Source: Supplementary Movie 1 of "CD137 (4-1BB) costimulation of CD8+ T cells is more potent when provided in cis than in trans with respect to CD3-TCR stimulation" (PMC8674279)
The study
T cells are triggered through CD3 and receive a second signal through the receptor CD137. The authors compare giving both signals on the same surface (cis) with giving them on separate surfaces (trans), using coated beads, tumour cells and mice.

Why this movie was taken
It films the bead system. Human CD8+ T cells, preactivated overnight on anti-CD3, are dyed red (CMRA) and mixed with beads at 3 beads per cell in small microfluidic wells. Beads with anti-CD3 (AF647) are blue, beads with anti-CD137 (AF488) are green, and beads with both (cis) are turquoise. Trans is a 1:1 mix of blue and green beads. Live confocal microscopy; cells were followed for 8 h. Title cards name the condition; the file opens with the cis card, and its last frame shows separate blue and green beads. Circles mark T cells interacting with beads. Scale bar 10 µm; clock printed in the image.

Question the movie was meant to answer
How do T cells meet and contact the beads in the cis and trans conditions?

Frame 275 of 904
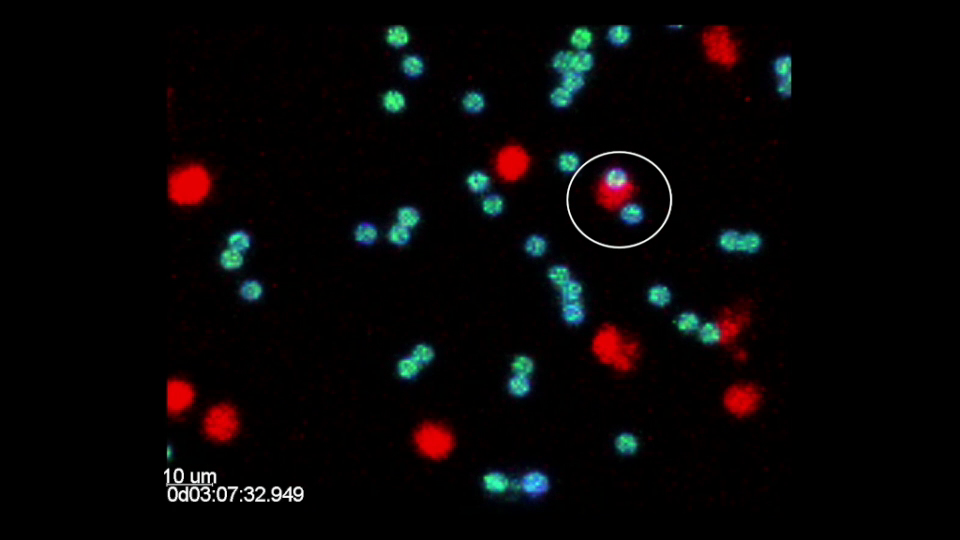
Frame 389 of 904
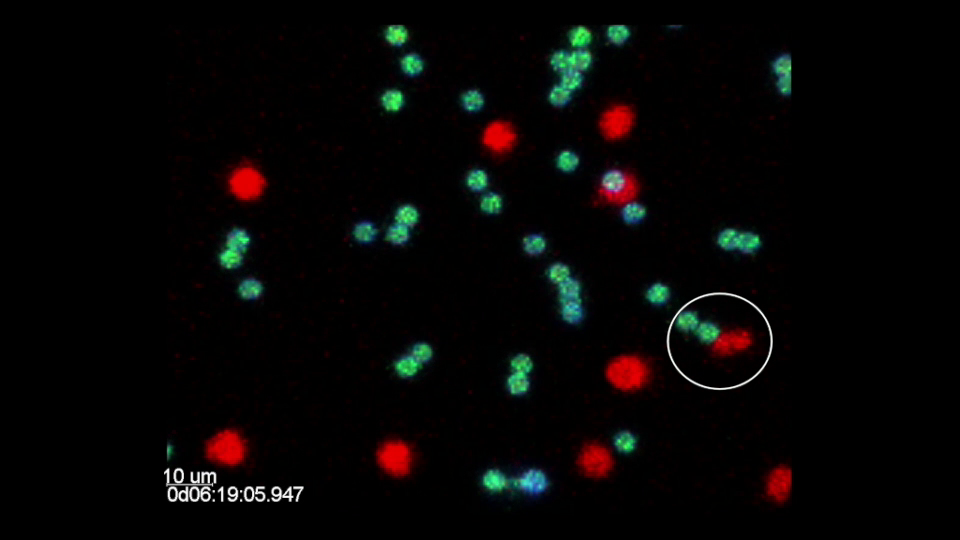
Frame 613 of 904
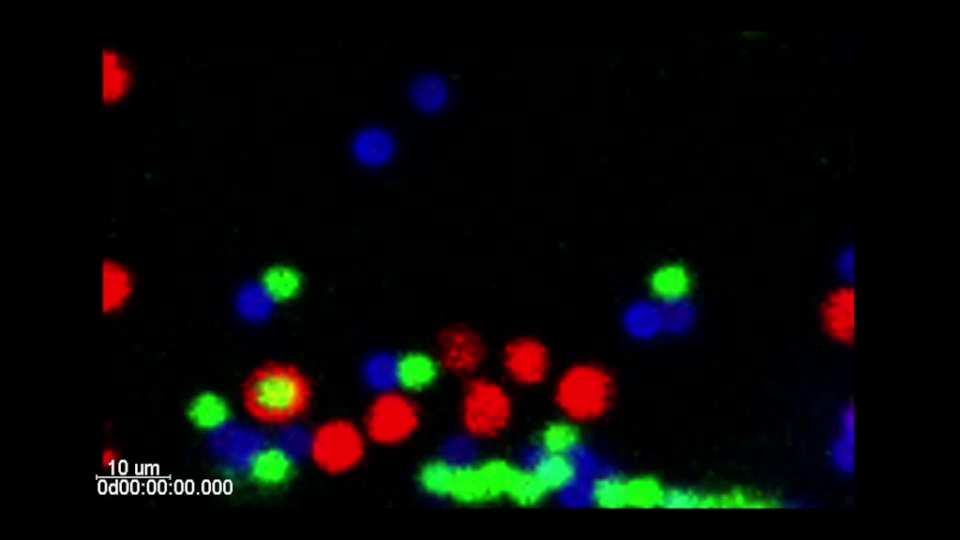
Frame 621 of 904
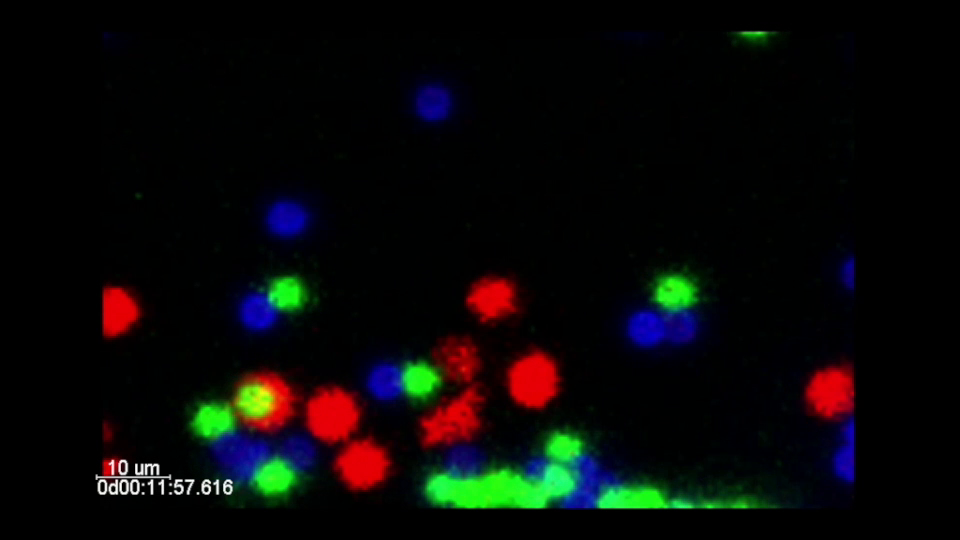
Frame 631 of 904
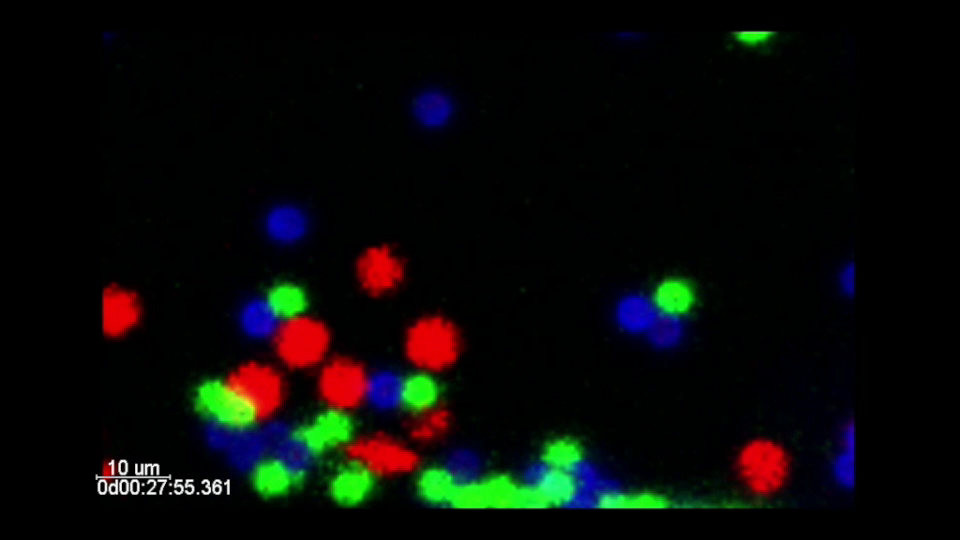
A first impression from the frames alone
Long contact looks positionally pinned on a cis bead but mobile on anti-CD137-only beads. Frames: the cis cell keeps its bead in much the same position, on or near the upper side of the cell, for hours. The trans cell's anti-CD137 beads overlap it, pivot, part to opposite sides and regather, yet at least one stays attached to the end. Inference: a patch engaging CD3 and CD137 together may be stabilised like a synapse, while a CD137-only patch may ride on mobile membrane or cortex, so ligand arrangement could change contact mechanics as well as duration. There is one cell per condition. The cis cell is also wedged against a second bead, and overlap in one plane does not prove grip.

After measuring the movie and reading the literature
Two-signal bead is not pinned to T cell
In one T cell each, a two-signal bead and a one-signal bead both wandered around the cell for hours; the one-signal bead moved more over 20 minutes, but with one cell per condition in very different surroundings the cause cannot be assigned to the bead's coating.

The decisive tests are missing: isotype beads, several isolated contacts per bead type, and a landmark on the cell surface. What follows compares one cis cell with one trans cell.

The first reader proposed that a T cell holds a bead carrying anti-CD3 and anti-CD137 in one place, while an anti-CD137-only bead pivots, hinting at a synapse-like anchor.

Both contacts are real and last for hours. The second green bead does cross to the opposite flank, but may only be a neighbour.

The cis bead is not pinned. Soon after capture, mostly before the reader's starting frame, it visits seven of eight angular octants as the cell carries it. Between frames 219 and 261 it moves from about 0 to 118 degrees, and after the cell is wedged it still ranges between about 55 and 160. Its angular spread from frame 206, 45 degrees, is larger than in any equally long stretch of the trans track (30-41); after wedging it is 26.8, against a trans median of 26.6. The tracker recognises a fixed object: a floor-stuck bead steps 0.22 um, the late cis bead 0.67, the trans bead 0.68.

Some measurements favour the reader. Over 20 minutes the trans bead turns about 25 degrees against 13, and the interval excludes zero. In micrometres it moves farther at 4, 20 and 60 minutes. Cell-centre error could produce the 4-minute gap but less readily the 20-minute one. At 4 and 60 minutes the angular difference is not resolved. So a difference between these two cells exists; a pinned-versus-mobile contrast does not.

I favour surroundings as the cause, at about 70%. The cis cell rests against a stuck bead from about frame 265, while the trans cell sits in a jostling pile. This cause is inferred, and the cis bead was fairly steady at frames 207-245, before wedging. A uniformly dyed cell also cannot show whether a bead slides or the whole cell rolls.

The paper uses the movie to show that beads are accessible in both arrangements, and plots contact frequency and duration in Supplementary Fig. 4. A reviewer remarked on apparent duration differences. Fig. 1 and Supplementary Fig. 6 add no bead positions. The nearest opened bead study shows anti-CD3, but not anti-CD28, beads halting T cells. I found no published comparison of bead mobility between these two bead types.

Conclusion: durable bead holding is confirmed and ordinary; the ligand-dependent anchoring is not supported.

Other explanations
(a) Joint CD3 and CD137 engagement anchors the patch while a CD137-only patch slides (first reader). For: b1 moves more at 20 min in degrees and at all lags in um. Against: early cis octant coverage, and no smaller cis angular spread overall; n = 1 per arm. About 10%.
(b) A cis contact that is mobile at first and anchors later. For: quieter after about 1 h, partly before wedging. Against: still shifts by about 118 deg between frames 219 and 261 and ranges over about 100 deg after frame 265. About 10%.
(c) Measurement: cell-centre error in the crowded trans field, and projection of a bead lying over the cis cell (radius 2.3 vs 3.8 um). Can account for the 4-min um step (noise simulation), less readily for the 20-min gap. About 10%, and probably contributes.
(d) Whole-cell rolling with the bead fixed on the surface: a uniformly dyed cell cannot separate this from sliding; compatible with every other reading.

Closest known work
PMC8674279 (opened): the source; same cells, contact frequency and duration, no bead angle or position.
PMC2928276 (opened), nearest bead study: anti-CD3 beads stop and depolarise T cells migrating on ICAM-1, anti-CD28 beads do not; it measures cell migration, not bead position, and has no CD137 or cis bead. Left as new would be bead mobility on CD3 plus CD137 versus CD137-only contacts, which this movie cannot establish.
PMC11721525 (opened): 4-1BB.zeta CAR T cells make longer synapses; CAR domains and target cells, no antibody beads.
PMC5299216 (not opened, abstract only): actin-driven bead transport on a fibroblast lamellipodium.
PMC3813591 (not opened, abstract only): patterned stimuli and microclusters.
Searches found no direct cis versus CD137-only bead mobility study.

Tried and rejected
First cis trackers jumped to the stuck neighbour or lost the bead; replaced in a check. Scaling by bead size replaced by scale bars. An earlier statement of a near full turn was narrowed to octants, because one jump is ambiguous at 4-min sampling. An earlier statement that wedging began at frame 245 was corrected to about 265. An earlier claim of equal angular mobility was dropped for the 20-min lag, where the test went against it. Other cis contacts, to beads that look stuck to the floor, and anti-CD3-only contacts in the pile were not tracked. Movie 2 has no beads.

